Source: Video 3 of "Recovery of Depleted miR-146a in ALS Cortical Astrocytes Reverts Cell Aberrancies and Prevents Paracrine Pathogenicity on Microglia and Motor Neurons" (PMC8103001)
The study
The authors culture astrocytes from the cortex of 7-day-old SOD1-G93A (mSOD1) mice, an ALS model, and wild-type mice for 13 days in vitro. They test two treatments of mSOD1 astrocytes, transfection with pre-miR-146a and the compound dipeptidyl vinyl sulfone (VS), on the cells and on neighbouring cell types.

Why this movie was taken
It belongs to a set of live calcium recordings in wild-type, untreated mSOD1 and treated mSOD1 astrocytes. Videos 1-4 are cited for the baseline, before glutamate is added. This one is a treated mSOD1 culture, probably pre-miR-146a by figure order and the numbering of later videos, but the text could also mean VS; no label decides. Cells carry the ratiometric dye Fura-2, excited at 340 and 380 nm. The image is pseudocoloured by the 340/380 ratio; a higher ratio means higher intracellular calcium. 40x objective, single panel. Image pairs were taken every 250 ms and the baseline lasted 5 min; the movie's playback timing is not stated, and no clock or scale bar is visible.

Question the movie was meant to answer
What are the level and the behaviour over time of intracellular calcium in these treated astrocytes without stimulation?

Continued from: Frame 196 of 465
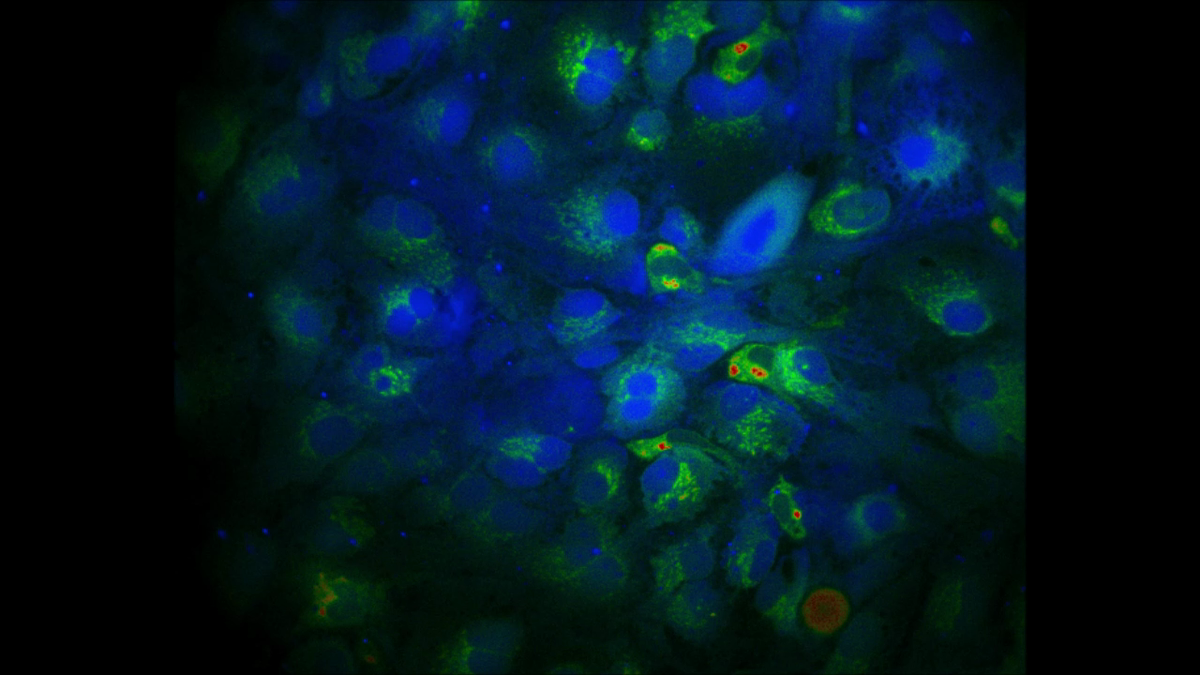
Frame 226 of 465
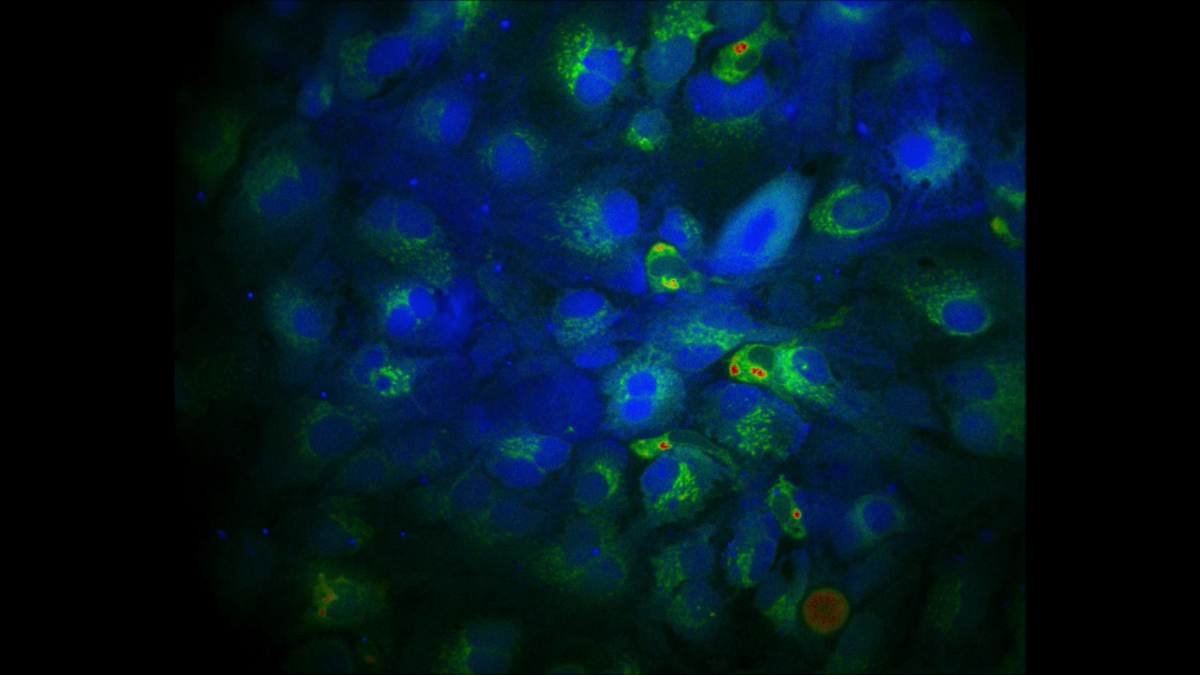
The coordinated calcium event passes its peak and recovers. The slender process falls first, while the oval, thread-filled cell and the thin, flat cell hold their raised Fura-2 ratio for one more image and then return to near rest. The small round cell between two binucleate cells peaks as the process declines, and the large oval cell may share a faint, brief rise. A thin process has much membrane for its volume, so pumps and exchangers could clear it faster, whereas a cell body has more calcium to return to the ER through SERCA.

The order, process before cell bodies, matches the first event. This strengthens the case for a small recurrent wave or a shared trigger, although the image spacing hides how it starts. If the movie spans the baseline evenly, recovery takes roughly 10–20 s.

The cell at the field's edge does not follow this course: its ratio continues to climb to the end of the interval. It therefore seems to run its own, slower event. The compact cells hold their levels.

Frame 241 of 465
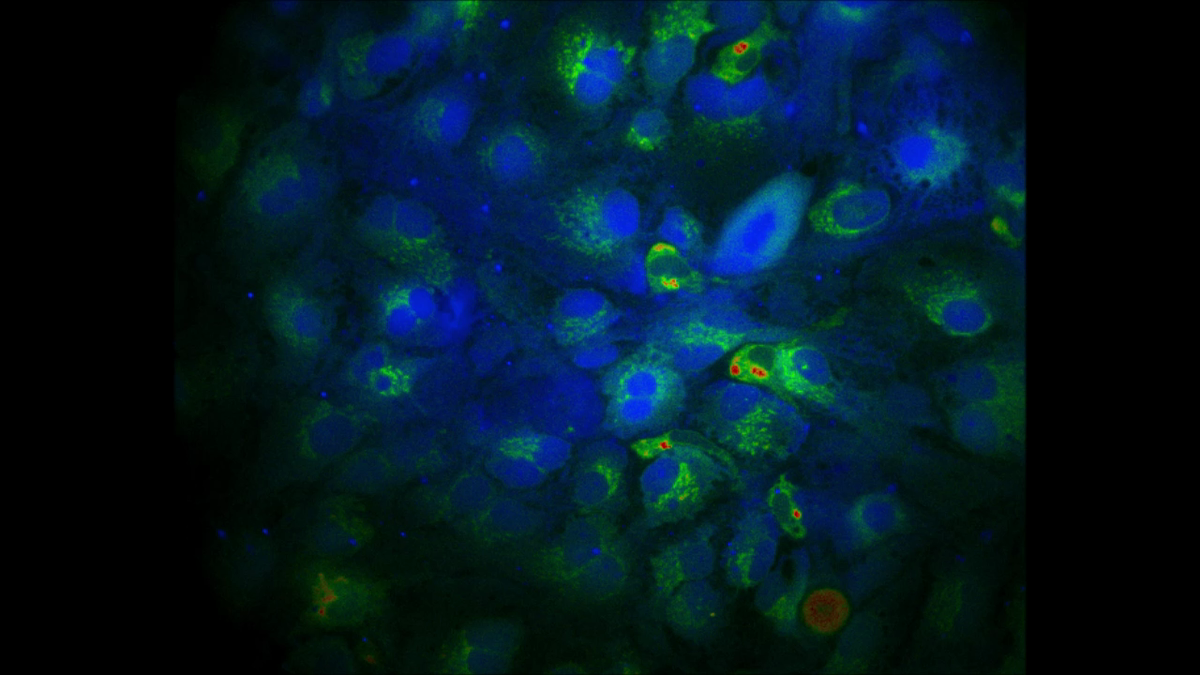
The group of coupled or co-triggered astrocytes is back at rest. The slender process, the oval, thread-filled cell and the thin, flat cell below the large oval cell all stay near the low Fura-2 ratio of their surroundings, so cleared calcium shows no immediate rebound. The small round cell settles too.

The main change is in the cell at the field's edge beside the upper compact cell, which now loses most of its raised calcium. If the movie spans the baseline evenly, its rise has lasted about 50 s, longer than the transients in the other group. Slower clearance or continued influx could prolong it, and nothing here separates these.

The record now reaches about 2.5 min on that assumption, with sparse activity in a few cells. The adjoining spots in the upper compact cell remain distinct. The large oval, compact and rounded cells keep their raised ratios, which leaves lasting calcium load and trapped dye unresolved.

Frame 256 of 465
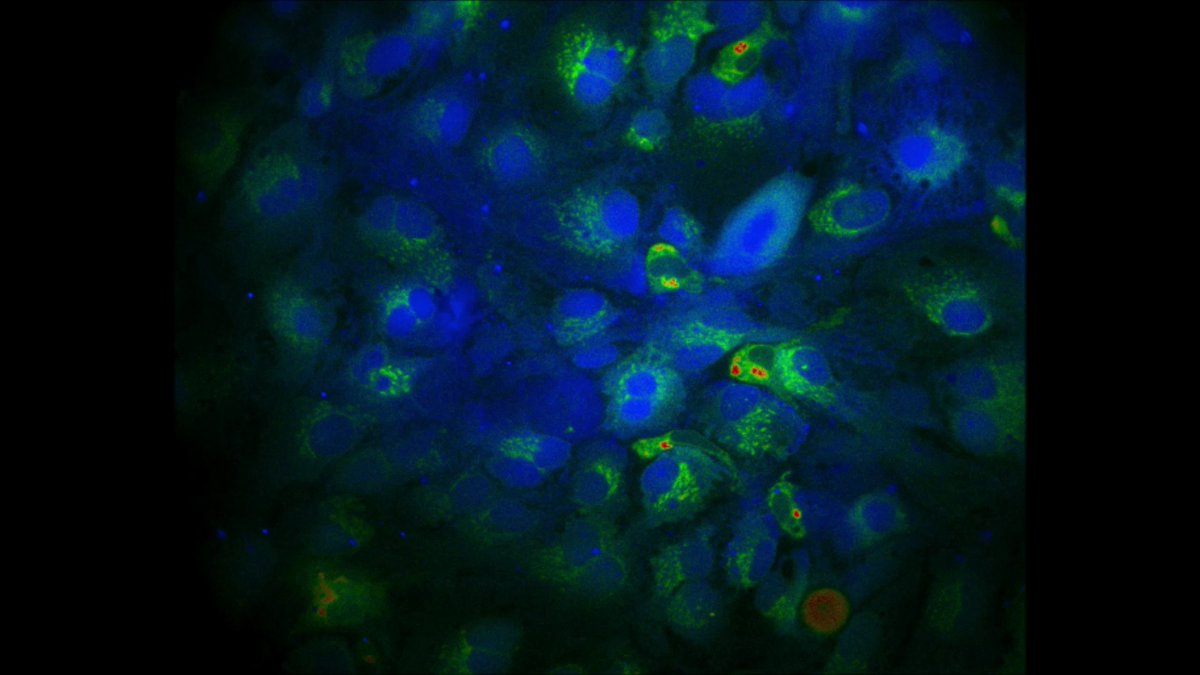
The astrocytes settle fully to rest, with no new transient and no wave between neighbours. The cell at the field's edge finishes its recovery, and the slender process, the oval, thread-filled cell and the thin, flat cell below the large oval cell all stay low, so their cleared calcium still shows no rebound. If the movie spans the baseline evenly, this adds about 10 s and brings the record to roughly 2 min 40 s.

The large oval cell keeps its even, moderately raised cytoplasm, and the rounded cell stays high. In the compact cell beside the oval one, the very high patches at the two ends of the nucleus look marginally weaker, but this is within the grain and too small to count as calcium clearance. The compact cell near the rounded one lengthens its thin, bent upper process without a visible change in ratio.

Perinuclear threads in the flat astrocytes keep their arrangement. If some are mitochondria, they show no obvious rounding or fragmentation, which severe calcium overload can cause in other cells, but no marker identifies them.

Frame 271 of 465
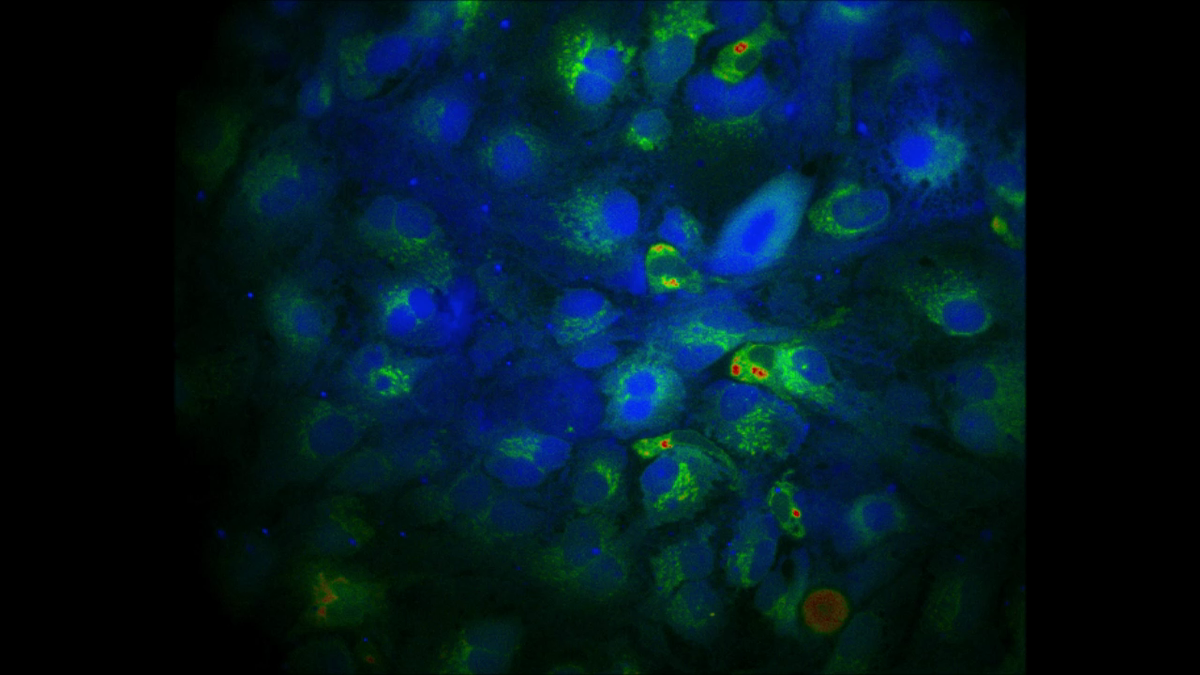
A small calcium rise returns to the slender process, whose Fura-2 ratio becomes slightly higher along its length. The change is weaker than in its two earlier events, and the oval, thread-filled cell and the thin, flat cell do not follow it, so it may be a purely local fluctuation. The rest of the sheet is quiet. If the movie spans the baseline evenly, this adds about 10 s and brings the record to about 2 min 50 s.

In the compact cell beside the large oval one, the end patches fade no further, so the marginal weakening I noted was probably only grain.

The astrocyte pressed against the brightest compact cell offers a useful comparison: a tiny high-ratio spot lies over its nucleus and stays put, while the surrounding nucleus remains low. Free calcium would spread through the nucleus within a second or so, so this is more likely dye in an organelle above or below the nucleus, or in a fold of its envelope. Despite direct contact, this astrocyte's nucleus does not approach the compact cell's level, giving no sign of calcium passing between them.

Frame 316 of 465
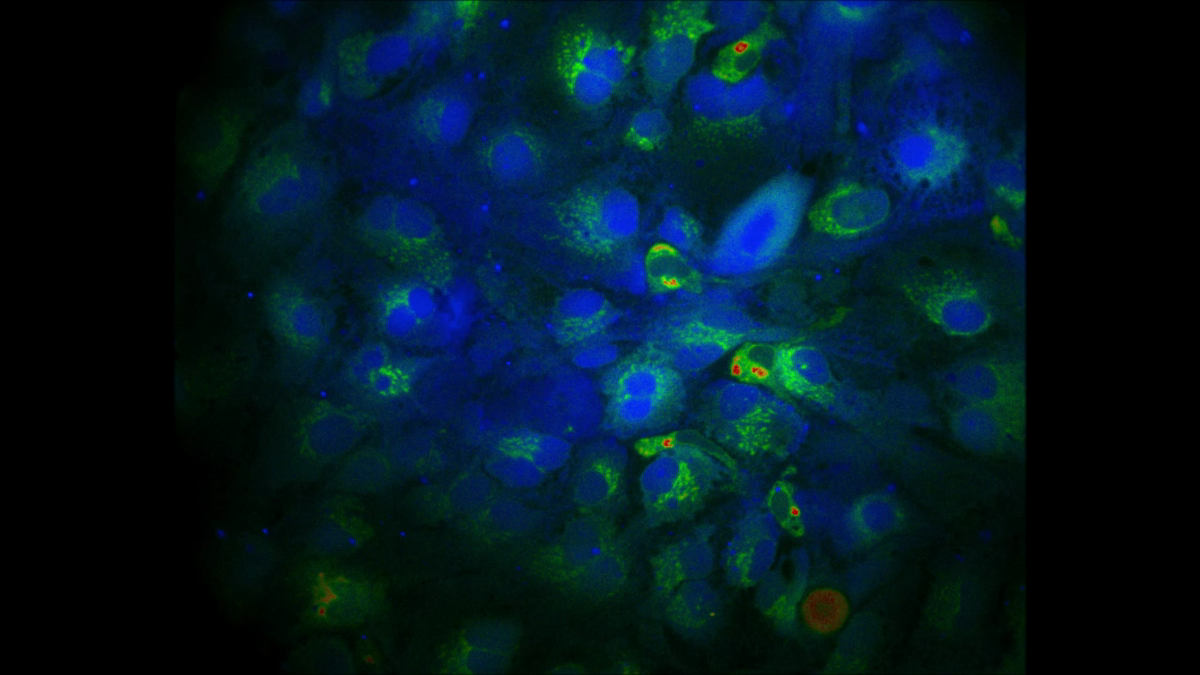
A third coordinated calcium event runs through the same group of astrocytes. The slender process stays modestly raised, then falls. Late in the interval the oval, thread-filled cell near its end rises, with a weaker rise in the thin, flat cell below the large oval cell. That flat cell is higher still at the end, when the process has already cleared. Activity therefore appears first in the process and strongest last in the flat cell, as expected for a signal relayed between neighbours, although a shared trigger with different delays is not excluded. If the movie spans the baseline evenly, this comes about 70 s after the second event, and the record reaches about 3 min 20 s.

The compact cells remodel at the same time. The slender one against the large astrocyte draws its tip back a little and becomes blunter, and its very high spot moves the same way. The one near the rounded cell lengthens its thin upper process, which gains a swollen end. Their overall ratio does not visibly change. This fits slow actin-driven movement, as in microglia or reactive astrocytes.

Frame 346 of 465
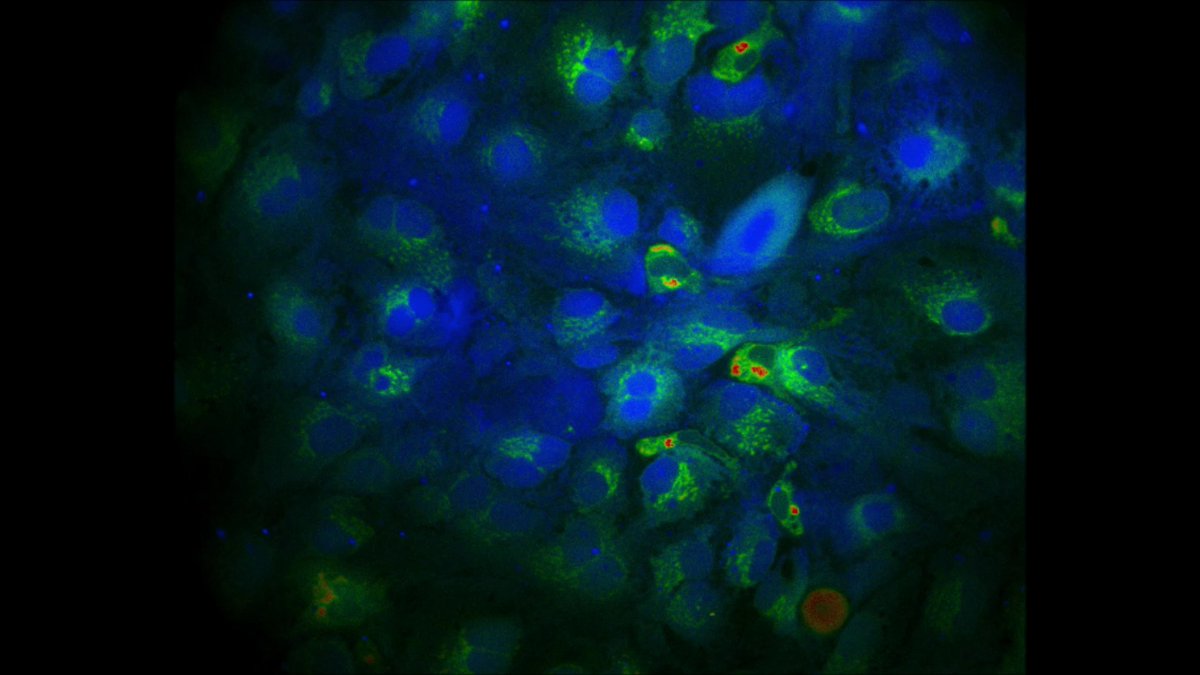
The third calcium event reaches a further cell as the first ones recover. The thin, flat cell below the large oval cell falls, and the oval, thread-filled cell declines. Meanwhile a very thin cell beyond the brightest compact cell and its neighbouring astrocyte rises across a broad area and is still partly raised at the end. Across the whole event, calcium has risen in turn in the slender process, the oval, thread-filled cell, the flat cell and this thin cell. That is the clearest sign so far of a small intercellular wave. If the movie spans the baseline evenly, it advances by about one cell every 10–20 s. Gap junctions or released ATP could carry it.

The compact cell near the rounded one extends its thin upper process further, with a swollen tip. The thin process beyond the brightest compact cell keeps a lobed end. Both changes fit ongoing actin-driven remodelling, without identifying microglia.

The record reaches roughly 3 min 40 s.

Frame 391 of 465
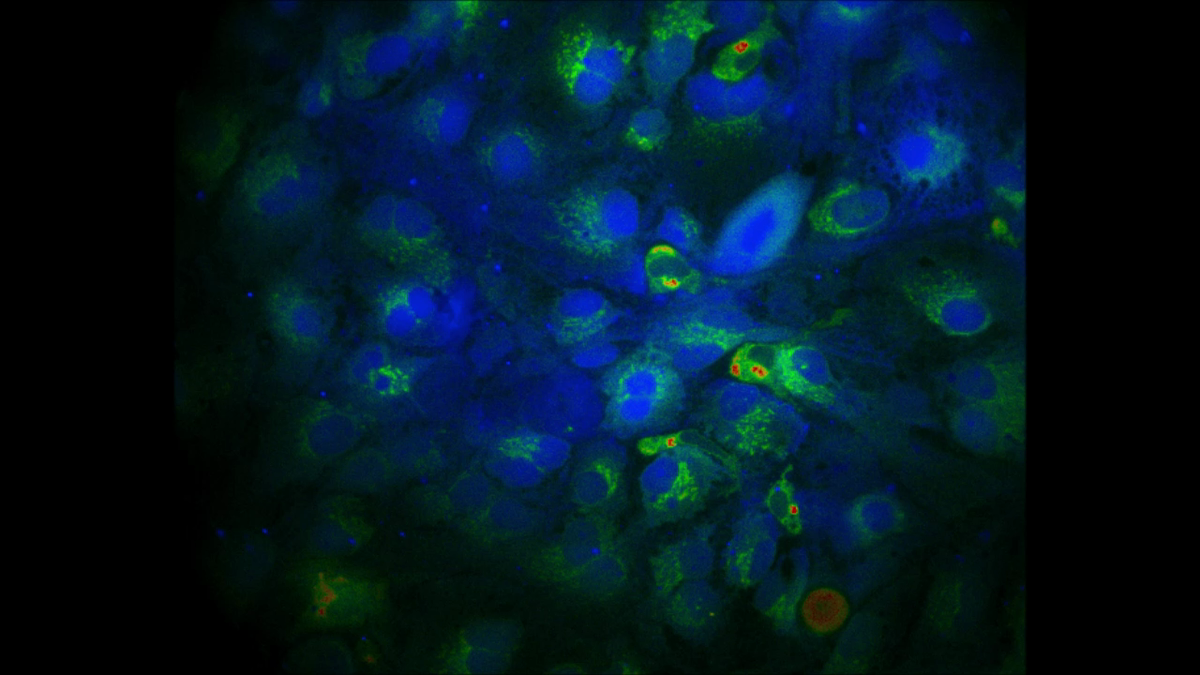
The third calcium event fades. The very thin cell beyond the brightest compact cell and its neighbour returns to rest, and the oval, thread-filled cell and the thin, flat cell below the large oval cell settle too. Early in the interval the small round cell between two binucleate cells rises modestly and then recovers. It also peaked late in the second event, but it lies apart from the last cell reached now, so a link is only a guess. No new wave follows.

The compact cells continue to change shape. The one near the rounded cell loses its swollen upper tip, leaving a thinner, bent extension, while its spot stays beside the nucleus. The slender one becomes blunter still. The lobed end of the thin process beyond the brightest compact cell persists. Neighbouring nuclei keep their outlines, so drift is unlikely to explain this, and repeated remodelling supports living, motile cells, possibly microglia or reactive astrocytes.

If the movie spans the baseline evenly, this adds about 30 s, reaching roughly 4 min 10 s.

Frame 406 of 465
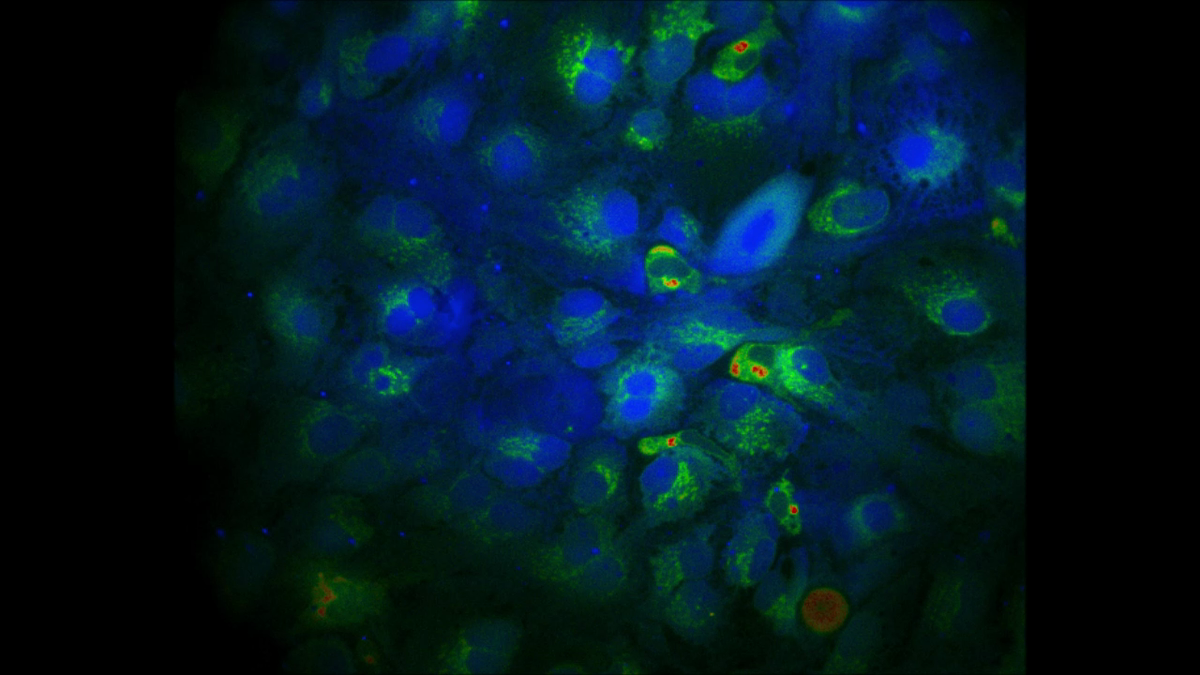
The cell at the field's edge beside the upper compact cell starts another calcium rise, its third in this record, while its neighbours stay at rest. The increase is diffuse across what is probably its nucleus, as expected when cytosolic calcium rises. It begins without activity in the slender process, the oval, thread-filled cell or the thin, flat cell, so this cell probably keeps its own rhythm. No wave appears.

The compact cell near the rounded one pulls back its thin, bent upper extension, leaving a shorter, narrower end, while its very high spot stays beside the nucleus and its cytoplasm keeps its Fura-2 ratio. The adjacent astrocyte nuclei keep their outlines, so this is probably a local actin-driven retraction rather than drift. The same end has now swollen, thinned and shortened, which fits a cell repeatedly probing its surroundings, as microglia do in other cultures, although reactive astrocytes remain possible.

If the movie spans the baseline evenly, this adds about 10 s, reaching roughly 4 min 20 s.

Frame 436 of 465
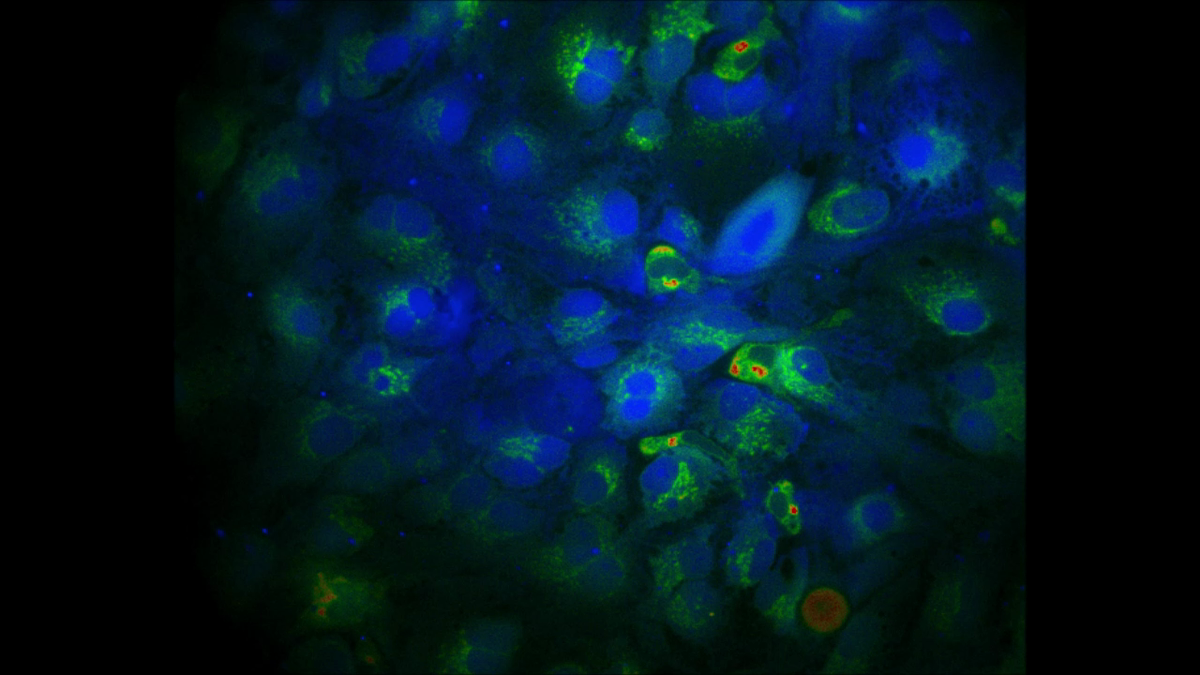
The cell at the field's edge beside the upper compact cell holds its raised calcium through this interval, with a shallow peak midway, while the other flat astrocytes stay near rest. If the movie spans the baseline evenly, its rise has now lasted more than 20 s, and again no neighbour clearly follows. The slender process and the thin, flat cell show no new transient, and no wave appears.

The compact cell near the rounded one loses its narrow, uneven upper end and becomes a smoother, blunter oval. Most of this change comes in the first half of the interval, and the new form then largely holds. Its very high spot stays at the same side of the nucleus and its Fura-2 ratio does not visibly change, so the movement comes without a detectable global calcium rise. Local actin and myosin activity probably drives it, with any accompanying calcium signal too small or brief to see here.

On the same assumption, this adds about 20 s, reaching roughly 4 min 40 s. Spontaneous activity has involved several cells, most of them in one neighbouring group.

